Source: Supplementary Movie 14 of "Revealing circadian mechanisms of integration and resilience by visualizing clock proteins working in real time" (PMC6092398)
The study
The authors use high-speed atomic force microscopy (HS-AFM) to watch single molecules of the cyanobacterial (Synechococcus elongatus) clock proteins KaiA and KaiC, and ask whether KaiC's phosphorylation state affects its interaction with KaiA. The proteins are purified; there are no cells.

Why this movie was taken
It is one of four movies of KaiC phospho-mimics (DE, DA, AE, AA) with KaiA. This one shows KaiC-DA, mimicking KaiC phosphorylated at S431 but not T432. Hexamers are fixed to AP-mica (silane-treated mica) with the C-terminal (CII) face up, and KaiA is in the solution (1 µM in the matching figure, without ATP). There is no fluorescence: the single panel is a height map, dark being low and bright being tall. KaiA on a hexamer is scored as a bright spot. The opening label gives 10 frames per second; the printed clock runs from 0 to 10 s. A scale bar is printed, but its value is not clearly legible in the opening frame.

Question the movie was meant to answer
Does KaiA associate with KaiC-DA hexamers, and if so, how long does it stay?

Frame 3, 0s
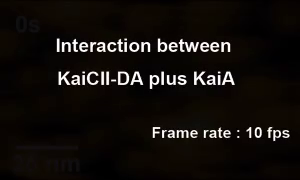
The system is the core of the cyanobacterial clock, reduced to two purified proteins. KaiC is a hexamer of two stacked rings, CI and CII. From other work, KaiA works as a dimer that captures the C-terminal tails projecting from CII, drawing out the A-loops and favouring KaiC autophosphorylation. T432 is phosphorylated first, then S431; T432 then loses its phosphate before S431. KaiC-DA, with aspartate at 431 and alanine at 432, therefore imitates the S431-only stage, when KaiC is normally dephosphorylating and KaiB on CI helps sequester KaiA.

Here the hexamers are held with their CII tails facing the solution, so KaiA can reach its docking site. The mutations lock the mimicked state, so KaiC cannot cycle at these residues, and any change in occupancy should reflect KaiA arriving and leaving. Ten frames per second resolves stays of about 0.1 s or longer; briefer contacts could be missed or look like flickers. A passing KaiA, or one stuck to the mica, could also look tall, so a spot must sit on a hexamer to count.

At 0 s the title still covers an almost black height map, with only faint mottling behind it. Neither individual hexamers nor bound KaiA can be identified, so starting occupancy is unknown.

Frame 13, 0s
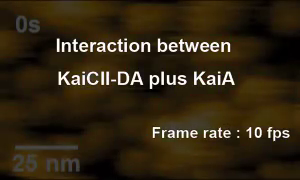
The KaiC-DA hexamers are coming into view as a crowded layer on the mica, but the proteins themselves have not visibly done anything. The clock still reads 0 s and the whole field brightens together as the title fades, so this rise is not KaiA binding. The scale bar now reads 25 nm, making many of the rounded bumps roughly 10–15 nm across, about what is expected for a KaiC hexamer of around 10 nm broadened by the tip. The dark gaps are probably lower ground between hexamers.

A few places, notably one below the centre of the field and another near the upper edge, stand a little taller than their neighbours. These could be hexamers already carrying KaiA, since KaiA may have bound before recording began, but taller or tilted hexamers would look similar. Only a spot that appears or vanishes on a hexamer that stays put would settle it, so occupancy remains unscored.

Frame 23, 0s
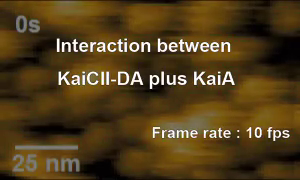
The KaiC-DA layer shows no molecular change here. The clock is still at 0 s, and every hexamer and gap keeps its shape and place while the whole field brightens evenly, so this is one height map fading in. That stillness says nothing yet about how firmly the hexamers are anchored or how long KaiA stays.

The clearer view does sharpen the starting state. The tallest material below the centre now looks like two neighbouring peaks rising above the surrounding hexamers, with another at the upper edge, while most hexamers sit at a similar, lower height. If those peaks are KaiA docked on the CII tails, only a minority of hexamers carry it at this instant, as might be expected if binding is brief or weak. That is a guess: overlapping hexamers or KaiA lodged between them could give the same height, and one snapshot cannot separate rare binding from rapid exchange.

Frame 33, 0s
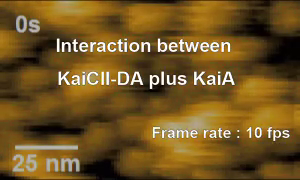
The KaiC-DA hexamers and any KaiA on them did nothing new over this interval. The clock stays at 0 s and the layer keeps the same peaks and gaps as it brightens evenly, so no arrival or departure can be scored.

The clearer height map adds one clue: the two tall peaks below the centre lie roughly 14 nm apart by the scale bar, about the spacing of neighbouring hexamers. That would fit two adjacent hexamers each carrying a KaiA dimer, though the caption partly covers them and tilted or raised hexamers remain possible.

Several hexamers also have ragged edges, streaked along the scan lines. Because the tip builds each image line by line, this could mean that hexamers, CII tails or loosely held KaiA shifted during the scan, but tip-tracking noise looks the same. Only comparison with later scans can tell these apart.

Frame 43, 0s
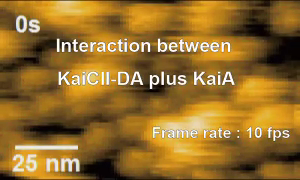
The KaiC-DA hexamers and any KaiA on them still show no change: the clock reads 0 s, and the same peaks and gaps simply brighten together, so no binding or release can be scored.

With the contrast nearly full, the starting layer looks less uniform than I suggested earlier. Besides the tallest pair below the centre and the peak at the upper edge, a site left of centre, partly behind the caption, also stands tall and could carry KaiA that bound before recording began. Several hexamers toward the right side stand at intermediate height, so the layer does not split cleanly into a low, empty class and a tall, KaiA-bearing one. Uneven seating or tilt on the mica could produce such a gradient, as could KaiA caught for only part of a scan, so the guess that just a minority carry KaiA is weaker. Height alone will not identify KaiA here; each hexamer must serve as its own baseline once the scans begin to advance.

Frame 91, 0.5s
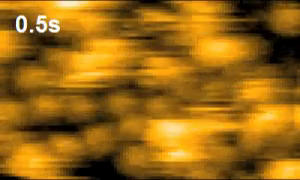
The KaiC-DA layer is now being rescanned, and tall material on it is rearranging within tenths of a second, as expected if KaiA exchanges quickly. Many low hexamers left of centre and the deep gaps stay put, so the whole layer is not simply drifting.

Left of centre, the tall site glimpsed behind the caption breaks into streaks at 0.1 s, sinks by 0.2–0.3 s and is only streakily raised at 0.4–0.5 s, probably KaiA loosening its hold on CII tails it already occupied. Below the centre, two neighbouring sites about 11 nm apart behave differently: the left one stays equally tall in every scan, while the right one, tallest at 0.2 and 0.4 s, collapses to thin streaks at 0.5 s. KaiA probably left the right-hand hexamer while another stayed on its neighbour, though a rocking hexamer could look alike. The earlier idea of both hexamers stably carrying KaiA is therefore weakened.

A hexamer in the upper right stands as a compact peak from 0.2 to 0.5 s, a candidate for KaiA staying about 0.3 s or longer. Near the centre, a hexamer that was low becomes raised from 0.4 s, perhaps a new arrival.

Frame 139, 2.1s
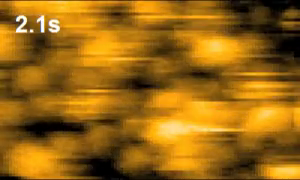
KaiA appears to be visiting some KaiC-DA hexamers briefly, while other tall sites hardly turn over. The clearest candidate is left of centre: the streaky site of 0.5 s forms a compact peak at 0.8–1 s, frays from 1.1 s and is low by 1.6 s, probably KaiA letting go after a firm stay of a few tenths of a second. As it empties, a low hexamer about 10 nm below gathers streaks at 1.7–1.8 s, carries a compact peak at 1.9 s and holds only loose height at 2–2.1 s. That may be the same KaiA recaptured by neighbouring CII tails, or another one arriving. Near the centre, the rise that began at 0.4 s becomes compact at 0.6 s and is gone by 0.7 s, leaving a low, seated hexamer, so KaiA probably stayed there about 0.3 s.

The upper-right peak stays tall apart from brief fraying at 0.9 s, so my 0.3 s minimum becomes nearly 2 s if KaiA remained, though a raised hexamer now fits equally well. Below the centre, the left peak never drops while height beside it rises and falls, suggesting local rebinding or rocking, not wholesale release.

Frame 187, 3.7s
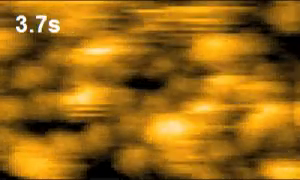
KaiA appears to be visiting the same KaiC-DA hexamer repeatedly. Left of centre, the streaks at 2.1 s become a compact peak at 2.2–2.3 s, thin out at 2.4–2.6 s, form a steadier peak at 2.8–3.3 s, fall to streaks at 3.4–3.6 s and return by 3.7 s. Low hexamers and deep gaps nearby hold their places, so this is probably KaiA letting go and rebinding, or one KaiA swinging on the flexible CII tails, with firm stays of about 0.2 to 0.6 s.

The upper-right peak sinks and breaks into streaks at 2.5–2.7 s, then is whole again at 2.8 s. This weakens my view of it as simply a raised hexamer; rapid rebinding or rocking fits better, and uninterrupted binding is excluded unless KaiA itself swung aside.

Below the centre, the left peak stays tall throughout, while height beside it surges at 2.6–3 s, collapses at 3.1 s and returns smaller, suggesting exchange around one stable site. Right of centre, streaky height spreads over a formerly low hexamer from 3.5 s, possibly another KaiA making loose contact.

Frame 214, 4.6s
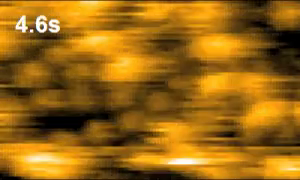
KaiA probably leaves two of the busiest KaiC-DA sites here, including the one I had called stable, while settling on two others. Left of centre, height stays compact from 3.7 to 4.1 s, frays at 4.2–4.3 s, breaks into streaks at 4.4 s and is low at 4.6 s, a firm stay of about half a second, much like the visit before it. Below the centre, height beside the left peak builds to a second peak at 4–4.1 s, then falls to streaks at 4.3 s; the left peak itself, tall in every scan until then, gives way at 4.4 s and is low by 4.6 s. The near-coincident losses could be chance, or the tip knocking KaiA loose.

Meanwhile, the right-of-centre hexamer that had gathered loose height carries a firm peak from 4.1 s onward, and a new peak forms between 4.1 and 4.5 s beside the central gap, which also fills in. Both could be KaiA arriving, but the lost gap suggests hexamers also shift there. At 4.6 s the scan lines are disturbed, so the intense streak near the lower edge is not a secure binding event and the low heights in that scan are provisional.

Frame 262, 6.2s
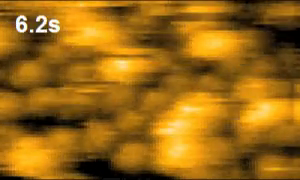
KaiA probably lets go of one KaiC-DA hexamer here while keeping hold at another and exchanging around others. Right of centre, the peak present since 4.1 s stays firm to 5.2 s, smears diagonally by 5.4 s, survives only as displaced height at 5.6–5.9 s and leaves a low, rounded hexamer at 6–6.2 s. A still-seated hexamer favours KaiA leaving over the protein shifting, with a firm stay of about 1.1 s.

Beside the central gap, the peak that formed at 4.1–4.5 s stays raised to 6.2 s, loosening only at 5–5.1 and 6.1 s: an association of nearly two seconds if it is KaiA, though the gap stays filled and a shifted hexamer is possible. At 5.8–5.9 s height spreads from it toward the central hexamer and is gone by 6 s, perhaps a brief second contact.

Below the centre, the left peak is back by 4.7 s, so what I called its loss was a brief interruption. It breaks up from 5.2 s, recovers at 5.7–5.8 s, frays at 5.9 s and joins a cluster of peaks at 6.2 s. Rapid rebinding from a local pool of KaiA, or mobile KaiA on neighbouring tails, would fit, though rocking hexamers remain possible. The upper-right peak stays compact throughout, while the formerly busy left-of-centre site shows only fleeting streaks, so turnover differs markedly between sites.

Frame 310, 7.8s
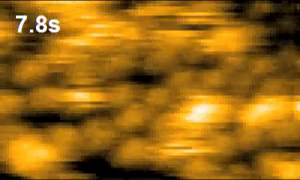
KaiA probably leaves several KaiC-DA hexamers here while settling more firmly on one. Beside the central gap, the peak raised since about 4.4 s lasts to 6.9 s, fraying at 6.5 and 6.8 s, and is gone at 7 s; the site then stays at ordinary hexamer height through 7.8 s. That would fit release after about two and a half seconds without prompt rebinding, but the peak shifts and the gap reopens from 6.6 s, so a moving hexamer may contribute. Right of centre, a hexamer about 15 nm from the one vacated by 6 s, raised to intermediate height in most earlier scans, becomes a compact peak at 6.9–7.1 s, is still raised at 7.2 s and low from 7.4 s. KaiA probably held it loosely, then firmly for a few tenths of a second, before leaving.

Below the centre, several unsteady peaks give way to one tall peak from 7 s onward, as its lower neighbour sinks. KaiA exchange between adjacent hexamers would do this, as would one hexamer lifting.

The upper-right peak, compact until 7 s, frays at 7.1–7.2 s, is whole at 7.3 s, nearly vanishes at 7.4–7.5 s and returns weaker and slightly displaced at 7.8 s, so even this long-lived association is interruptible. The tall sites at the right and lower left barely change and may be raised hexamers.

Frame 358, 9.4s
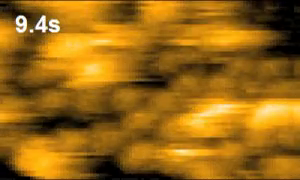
KaiA probably returns to a left-of-centre KaiC-DA hexamer that had been empty for about seven seconds, while a long-held association below the centre starts to loosen. The hexamer that carried height at 0.8–1 s, low since 1.6 s, rises at 8.8 s and holds a compact peak at 8.9–9.4 s. Its neighbour beside the gap shows streaks at 8 s and afterwards only flickers, so KaiA may have passed between neighbouring CII tails. The adjoining area rises too, so hexamers lifting together remain possible. Just above, a tall site flares into a strong, compact peak at 8.1–8.2 s and drops back by 8.3 s, perhaps another KaiA held for about 0.2 s.

Below the centre, the peak dominant since 7 s stays tall through 9.2 s, then lowers and splits into a slanted ridge at 9.4 s. If KaiA, it stayed about two seconds, longer than most earlier visits, though it has not clearly left, and slight drift in the last scans may distort its shape.

The upper-right peak recovers by 8 s but frays at 8.2, 8.7 and 9.1 s; a spot beside it at 8.2–8.4 s suggests a brief contact. KaiC-DA thus seems to permit repeated KaiA association of quite variable duration.

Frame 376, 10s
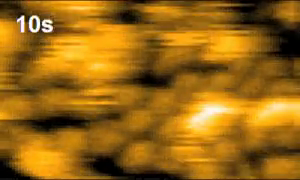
KaiA probably makes one of its briefest clearly formed visits here, while other KaiC-DA sites keep flickering without emptying. Near the centre, a hexamer that is low and rounded at 9.4 s gathers streaks at 9.5 s, carries a compact peak at 9.6 s and is low again by 9.7 s. The unchanged hexamer before and after favours KaiA binding and leaving within about 0.2 s.

The left-of-centre peak holds through 9.9 s and weakens at 10 s, giving a stay of roughly a second since 8.9 s if KaiA remained. Below the centre, the peak alternates between streaks (9.7 and 9.9 s) and compact height (9.6 and 9.8 s), then stands very tall at 10 s, so what I called loosening was not lasting release. KaiA swinging on flexible CII tails, rapid rebinding or a rocking hexamer could do this.

Overall, KaiA appears able to associate with KaiC-DA, for about 0.1 to 2.5 s where both arrival and departure were seen. Whether that is weak or strong needs the other mimics and a KaiA-free control.

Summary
KaiC-DA hexamers display C-terminal tails that, from other work, KaiA captures to promote KaiC autophosphorylation; the DA mimic imitates the S431-only stage. The title covers the layer at 0 s, so initial occupancy is uncertain. From 0.1 s KaiA probably came and went at a few hexamers, while many neighbours stayed low.

Left of centre, three hexamers took turns. One was tall at 0 s, again at 0.8–1 s, then low from 1.6 s until KaiA probably returned at 8.9–9.9 s. A neighbour about 10 nm away was visited repeatedly from 1.7 to 4.3 s, with firm stays up to 0.6 s. A third site, beside the central gap, stayed raised from 4.1–4.5 s to 6.9 s, though the gap filled meanwhile. Right of centre, one hexamer was tall at 4.1–5.2 s and its neighbour at 6.9–7.1 s. Below the centre, one peak held until 4.3 s, height then moved among adjacent sites, and another dominated from 7 s. An upper-right peak lasted through most of the movie but broke up at 2.5–2.7 and 7.4–7.5 s. Tall sites at the right and lower left barely changed.

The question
Probably yes: KaiA associates with KaiC-DA, often transiently. The best evidence is height that appears and disappears over a hexamer that remains seated: near the centre at 0.4–0.6 s and, on another hexamer, at 9.5–9.6 s; right of centre at 4.1–5.2 s; left of centre, low from 1.6 to 8.7 s and compact from 8.9 s. In the paper's movie of tail-less KaiC with KaiA, hexamers stay nearly level and none shows such a rise, which supports tail-dependent KaiA binding over rocking, although that movie is slower (1.25 frames per second). Bracketed stays run from about 0.1 to 1.1 s, perhaps 2.5 s beside the gap; constantly tall sites could hold KaiA for the full 10 s or be raised hexamers. Crowding, drift and streaks prevent a reliable mean. In single movies of the other mimics, most AA hexamers stay tall, whereas DE hexamers are mostly level with a few mobile spots, so occupancy appears to differ with phospho-state; a ranking needs many recordings. Elsewhere, S431 mimics are reported to expose the A-loops less and bind KaiA more weakly (PMC7271899).

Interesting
1. Tall events recur at a few sites while many hexamers stay low, and resting heights vary about three times more than on tail-less KaiC or DE layers. Some tall hexamers may hold KaiA for long periods, or the layer may simply be unevenly seated. Confidence is high in the unevenness, low in the cause. Mapping the same DA layer before and after adding KaiA would test this.

2. Height shifts between adjacent sites: left of centre one hexamer empties at 1.1–1.6 s just before its neighbour fills at 1.7–1.9 s, and below the centre three peaks lie only about 8–10 nm apart at 6.2 s. KaiA may pass between neighbouring tails, which crowding could promote. Confidence is low, because independent binding or tip effects could look alike. Comparing isolated with crowded hexamers and tracking singly labelled KaiA by fluorescence would test it.

3. Compact peaks often fray into streaks before disappearing or recovering, as left of centre at 4.2–4.4 s. KaiA may pass through a loosely tethered state before release or recapture. Confidence is low to moderate. Varying tip force and scan speed, shortening the tails and measuring single-molecule FRET would separate tethering from tip disturbance.

